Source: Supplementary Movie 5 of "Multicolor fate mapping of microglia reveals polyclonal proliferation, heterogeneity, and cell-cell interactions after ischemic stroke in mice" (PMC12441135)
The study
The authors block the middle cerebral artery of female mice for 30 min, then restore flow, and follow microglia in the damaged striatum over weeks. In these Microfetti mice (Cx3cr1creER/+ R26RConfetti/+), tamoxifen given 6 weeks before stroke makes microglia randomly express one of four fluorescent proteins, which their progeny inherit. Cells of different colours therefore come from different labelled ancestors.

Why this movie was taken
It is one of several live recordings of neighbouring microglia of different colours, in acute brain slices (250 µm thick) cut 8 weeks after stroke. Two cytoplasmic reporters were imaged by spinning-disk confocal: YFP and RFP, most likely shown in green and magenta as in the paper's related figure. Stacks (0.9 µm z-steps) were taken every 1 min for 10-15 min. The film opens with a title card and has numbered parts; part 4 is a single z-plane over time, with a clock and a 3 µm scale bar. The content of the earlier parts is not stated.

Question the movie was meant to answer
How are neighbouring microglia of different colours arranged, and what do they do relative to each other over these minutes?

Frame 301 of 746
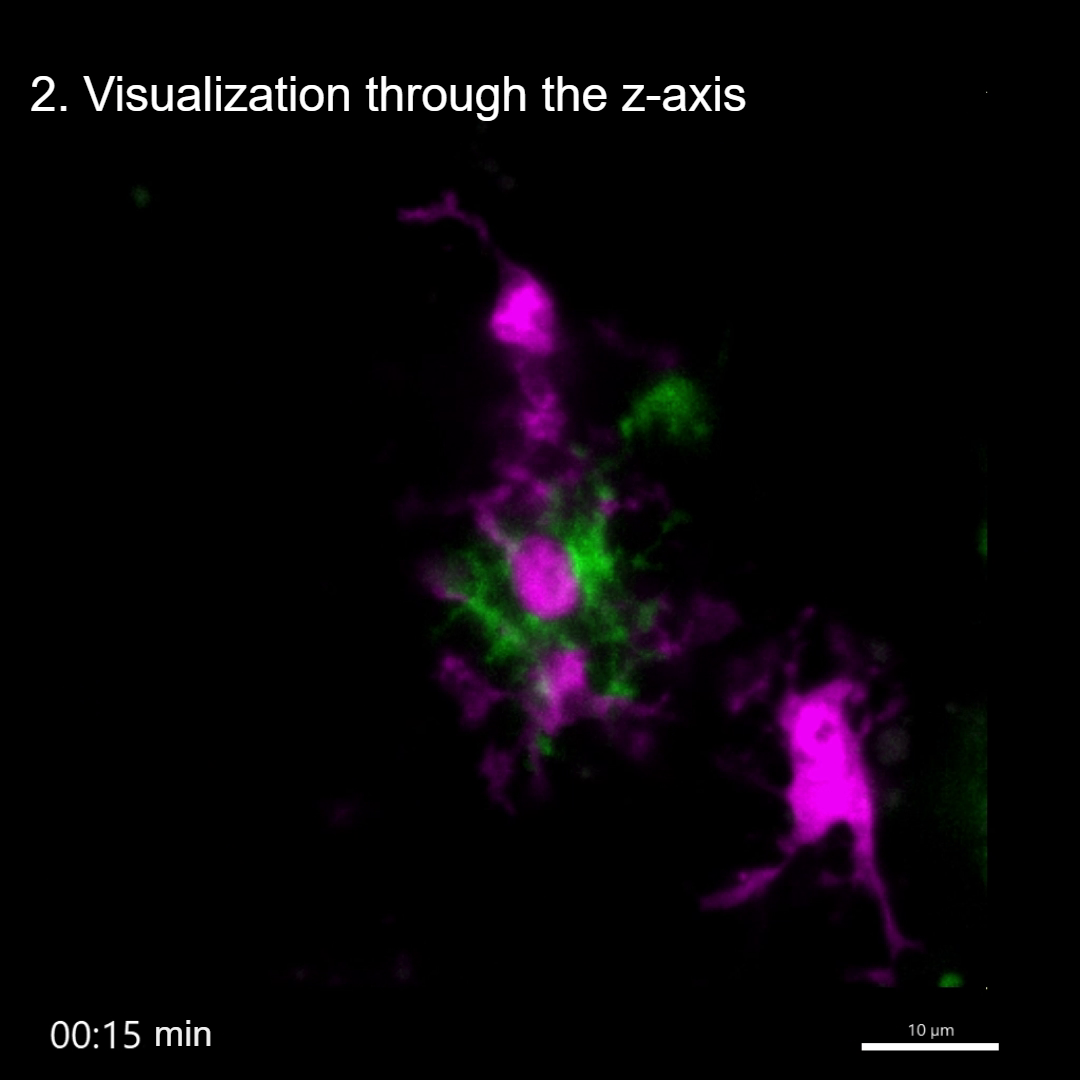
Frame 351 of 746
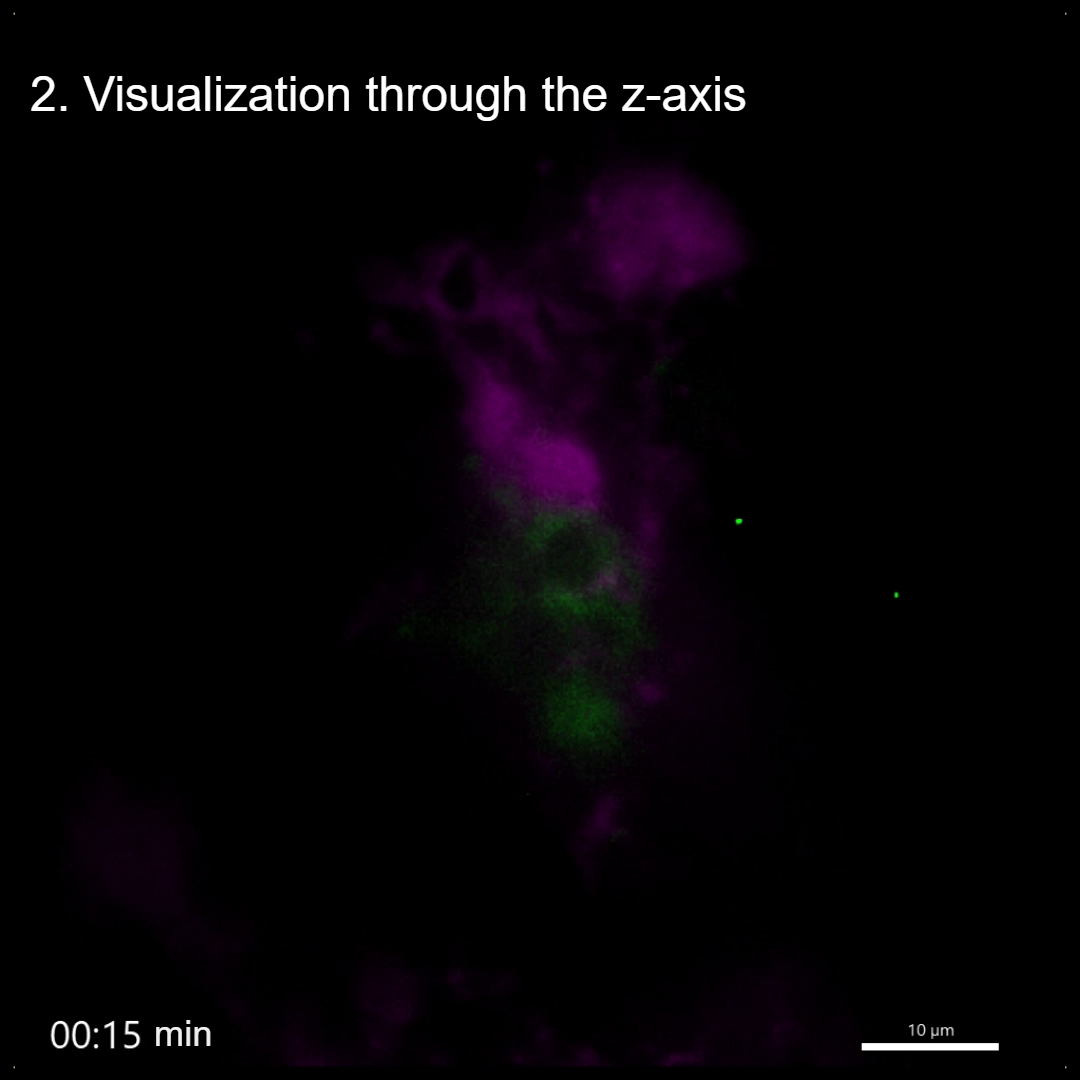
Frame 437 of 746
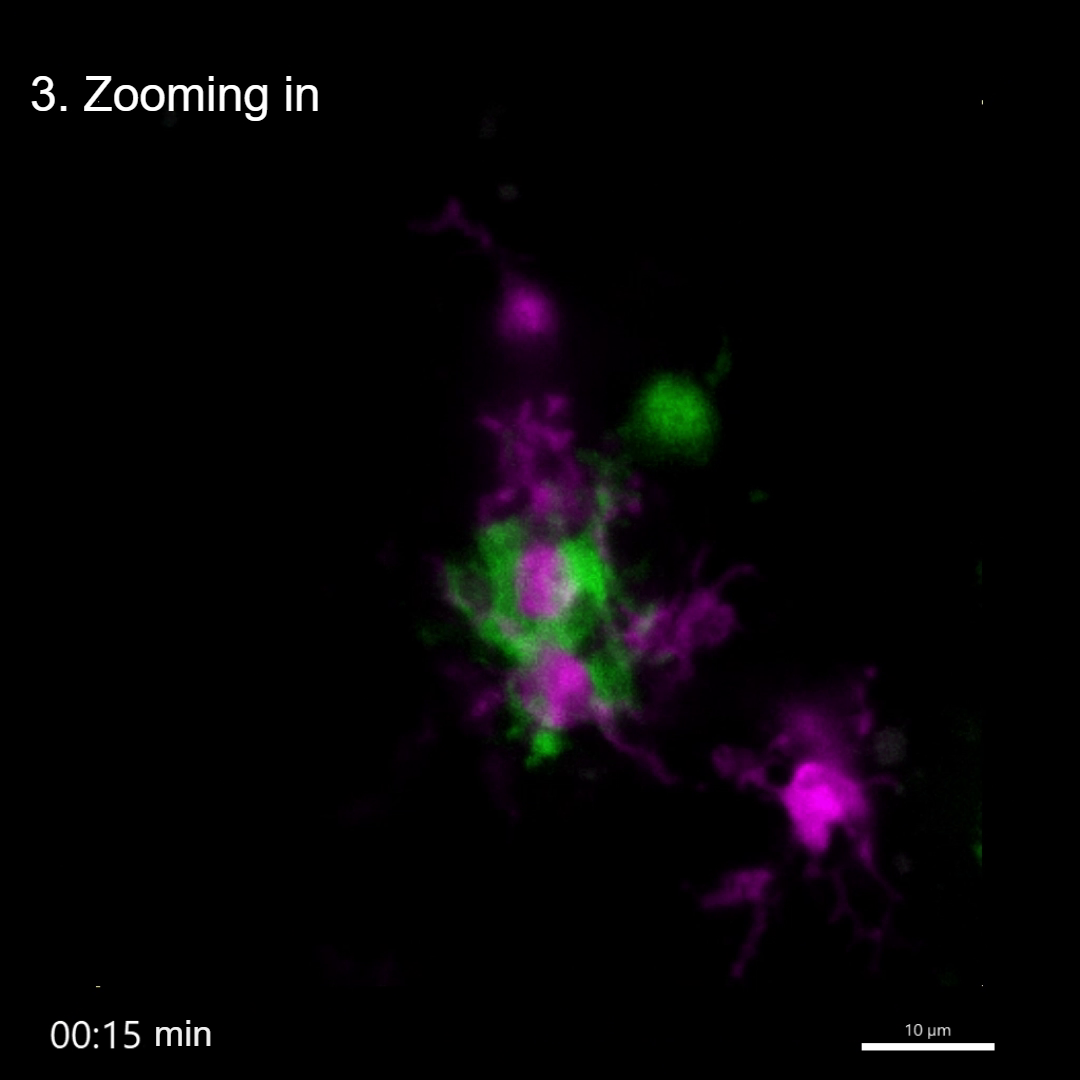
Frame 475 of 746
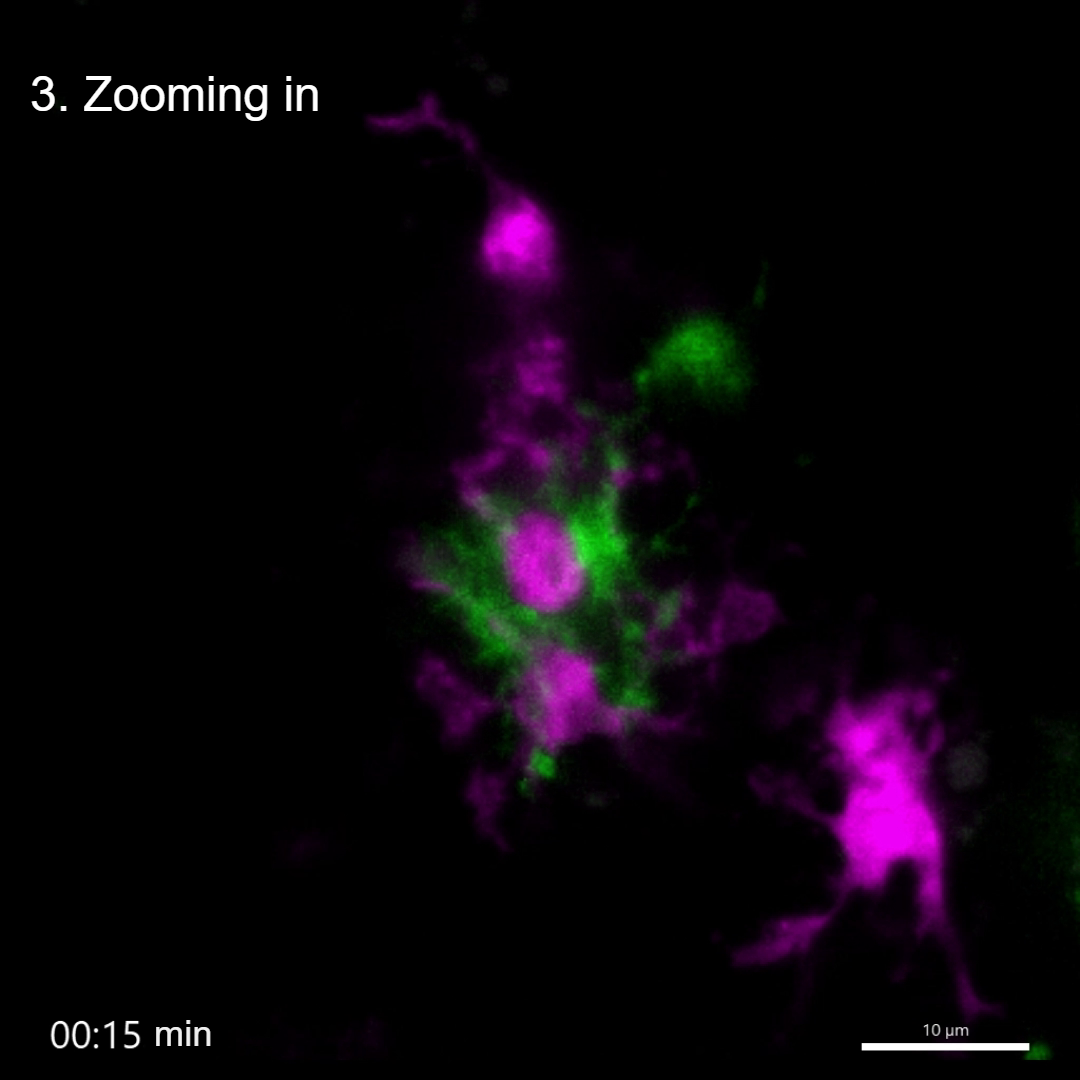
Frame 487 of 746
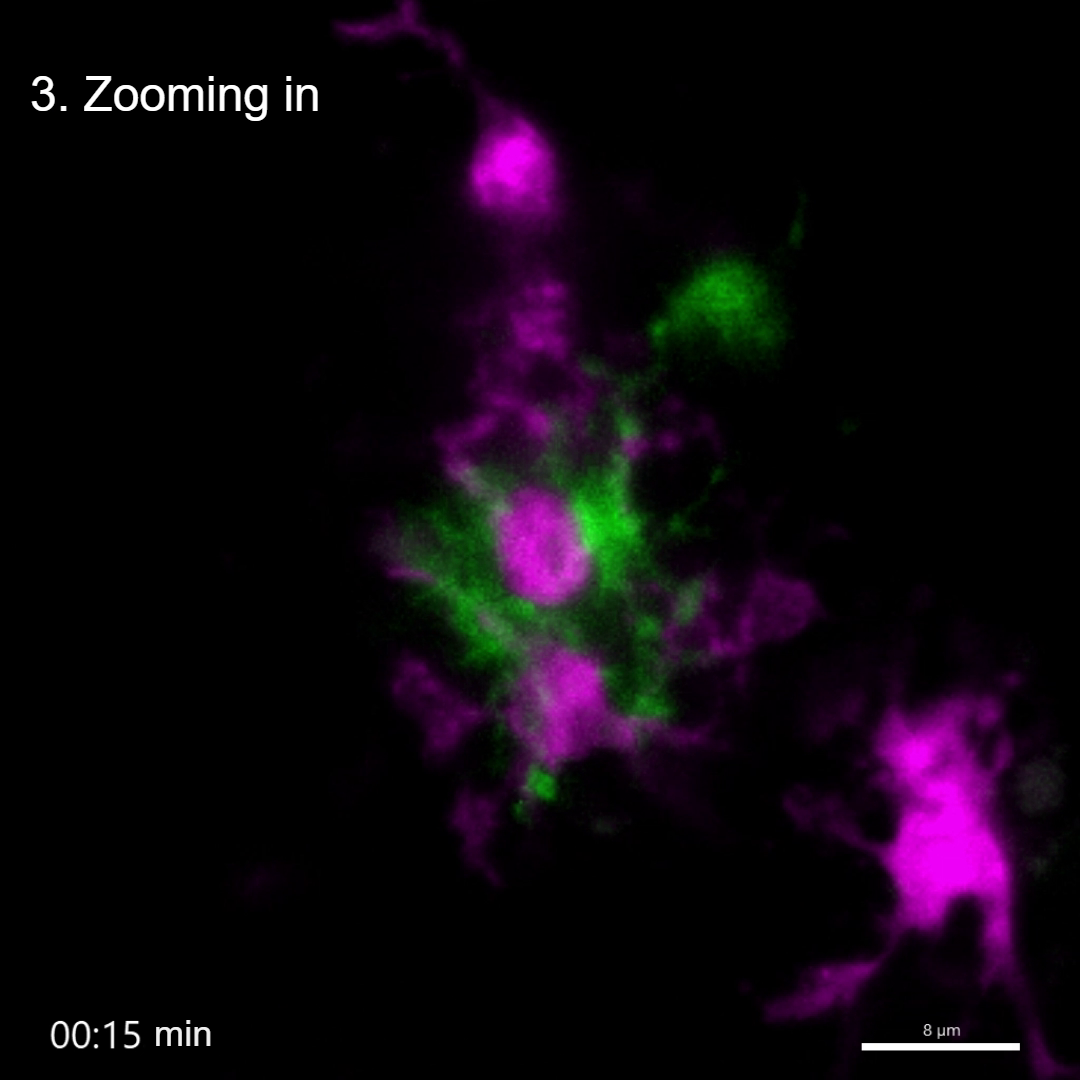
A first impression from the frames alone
Cell-in-cell-like geometry: YFP soma forms a crescent around a smooth RFP oval that is close to nucleus-sized. In frames: single planes show a smooth RFP oval of about 4.5 by 6 µm, bordered by YFP on both flanks and at its base from 0 to 15 min. Deeper planes show the YFP soma as a curved mass on one side. Known: microglial somata are usually larger than this, and the elongated RFP soma in the same field is clearly bigger. In entosis and emperipolesis in other systems, the host is pushed into a crescent around a rounded guest. Inference: the guest may be a compressed soma, a lobe of another cell, or an early or stalled engulfment. Against full engulfment, the YFP border is incomplete, a process leaves the oval's shoulder, and nothing shrinks. Two-cell contact is the authors' title; the open point is whether it is partial invasion rather than side-by-side adhesion.

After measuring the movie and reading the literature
Small immune cell body cupped by its neighbour
In one mouse brain slice eight weeks after stroke, two small red-labelled microglial bodies sit in a bowl formed by a yellow-labelled microglial cell; no yellow roof is seen within the imaged depth and nothing shrinks over minutes, so tight nesting is likelier than one cell swallowing another, though the decisive tests were not done.

The deciding tests are missing: no membrane view, nuclear stain, lysosome marker or long follow-up exists for this cluster, and axial colour offset was not tested. What follows rests on one YFP cell and two RFP bodies, in 1 of 5 movies.

The geometry the first reader described is there. The oval is about 6 by 4.5 µm at half-maximum, small beside an isolated YFP soma (up to 38 µm2) and the right-hand RFP cell (about 53 µm2), but matched by the second RFP body below it (20-22 µm2). Small size is therefore no sign of a squeezed guest.

Rebuilt as a stack and viewed from the side, the YFP cell lies under the oval and along its flanks, like a bowl. In slices 6-11 YFP borders 92-97% of the outline; the same measure gives 0-17% for three other RFP cells in the field and 22-28% for the RFP soma in flat-contact Movie 4. That is why single planes resemble a cell inside a cell.

Upwards the bowl seems open: YFP over the oval's upper face is near background in slices 0-3, and the border drops to 33%. An RFP process leaves the oval's shoulder and a strand reaches the second body, which the same YFP cell borders alike. Area stays at 16.5-17.0 µm2 from 8 to 15 min.

Some measurements go the other way. In the plane filmed over time, the YFP border is complete in 7 of 9 arrow-free samples, and the oval's RFP falls about 11% in 15 min. YFP flanks reach the first slice, so a roof above the stack is possible. Axial blur is strong, with the isolated soma spanning 13 slices.

Nesting, with a YFP cell under and beside two RFP bodies, remains the best explanation at about 80%. Whether the bodies are one RFP cell or two is open. Live partial invasion is at about 7%. Cause and function are untested.

The paper already calls this film entangled soma-soma contact in a nodular formation and describes wrapping in Fig. 6a; its STED example has a sharp border, and the review file notes complementary shapes. Supplementary Fig. 9c could not be opened. Elsewhere, mouse microglia did not take up microglial debris in vivo (PMC9592609). What is left as new is a measured shape for one example of a reported contact, which leans against engulfment without excluding it.

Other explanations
(1) Oval and second body are two swellings of one RFP cell over the YFP cell. For: strand between them, merged outline in slices 0-3. Against: path strength to the upper RFP cells is equal, so the link is not specific. About 45%; compatible with nesting.
(2) Early or stalled engulfment or live cell-in-cell invasion. For: border 0.92-0.97 in mid slices and complete in 7 of 9 time samples, curved YFP mass, small oval, slight RFP dimming. Against: no YFP over the upper face in slices 0-3, RFP process and strand, constant area, second body alike. About 7%.
(3) Complete internalisation: the upper face and outgoing RFP speak against it; a roof above the stack is not excluded. About 2%.
(4) Uptake of a dying RFP cell: oval is smooth, unfragmented and apparently branched; the 11% dimming is weakly for it. About 4%.
(5) Optical effects: axial blur or axial colour offset could create part of the YFP floor. The offset was not tested. About 7% as a full explanation of the cup.
(6) YFP/RFP sisters: very unlikely because progeny inherit the label. The two RFP bodies may be sisters.

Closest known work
PMC12441135 (source, opened) is nearest: the same contact, named entangled/nodular, with wrapping and complementary shapes. What is left: a measured bowl shape for one YFP cell and two RFP bodies.
PMC9592609 (opened, passages): in sparsely labelled mice microglia did not take up microglial debris; astrocytes did. It concerns dead debris, not living neighbours after stroke.
PMC11524473 and primer PMC11527359 (abstracts or openings only): zebrafish developmental microglia clear debris of other microglia; different species, stage and target.
PMC10891081 (abstract only): microglia nodules in multiple sclerosis and stroke tissue; clustering, no enclosure described in what was read.
PMC8534218 (abstract only): classes of cell-in-cell structures.
PMC1808448 (abstract only): multinucleated giant cells in a rat ALS model; fusion, unlike the separate colours here.
The electron-microscopy stroke study that the paper cites (ref. 48) was not located or opened.

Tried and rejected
Path continuity as proof that the oval belongs to the second RFP body: links equally to upper RFP cells. Area in frames 533-603: arrow overlays. Calibrated depth: sweep levels differ between directions. Movie 4 YFP-body score (0.67-0.83): seed on dim or mixed pixels; taken at face value it would count against specificity, so the measure should be repeated on raw data. Small size as evidence of compression: the second body is the same size. A persistent open side in the part 4 plane: not supported, border complete in 7 of 9 samples; openness now rests on the upper slices only.

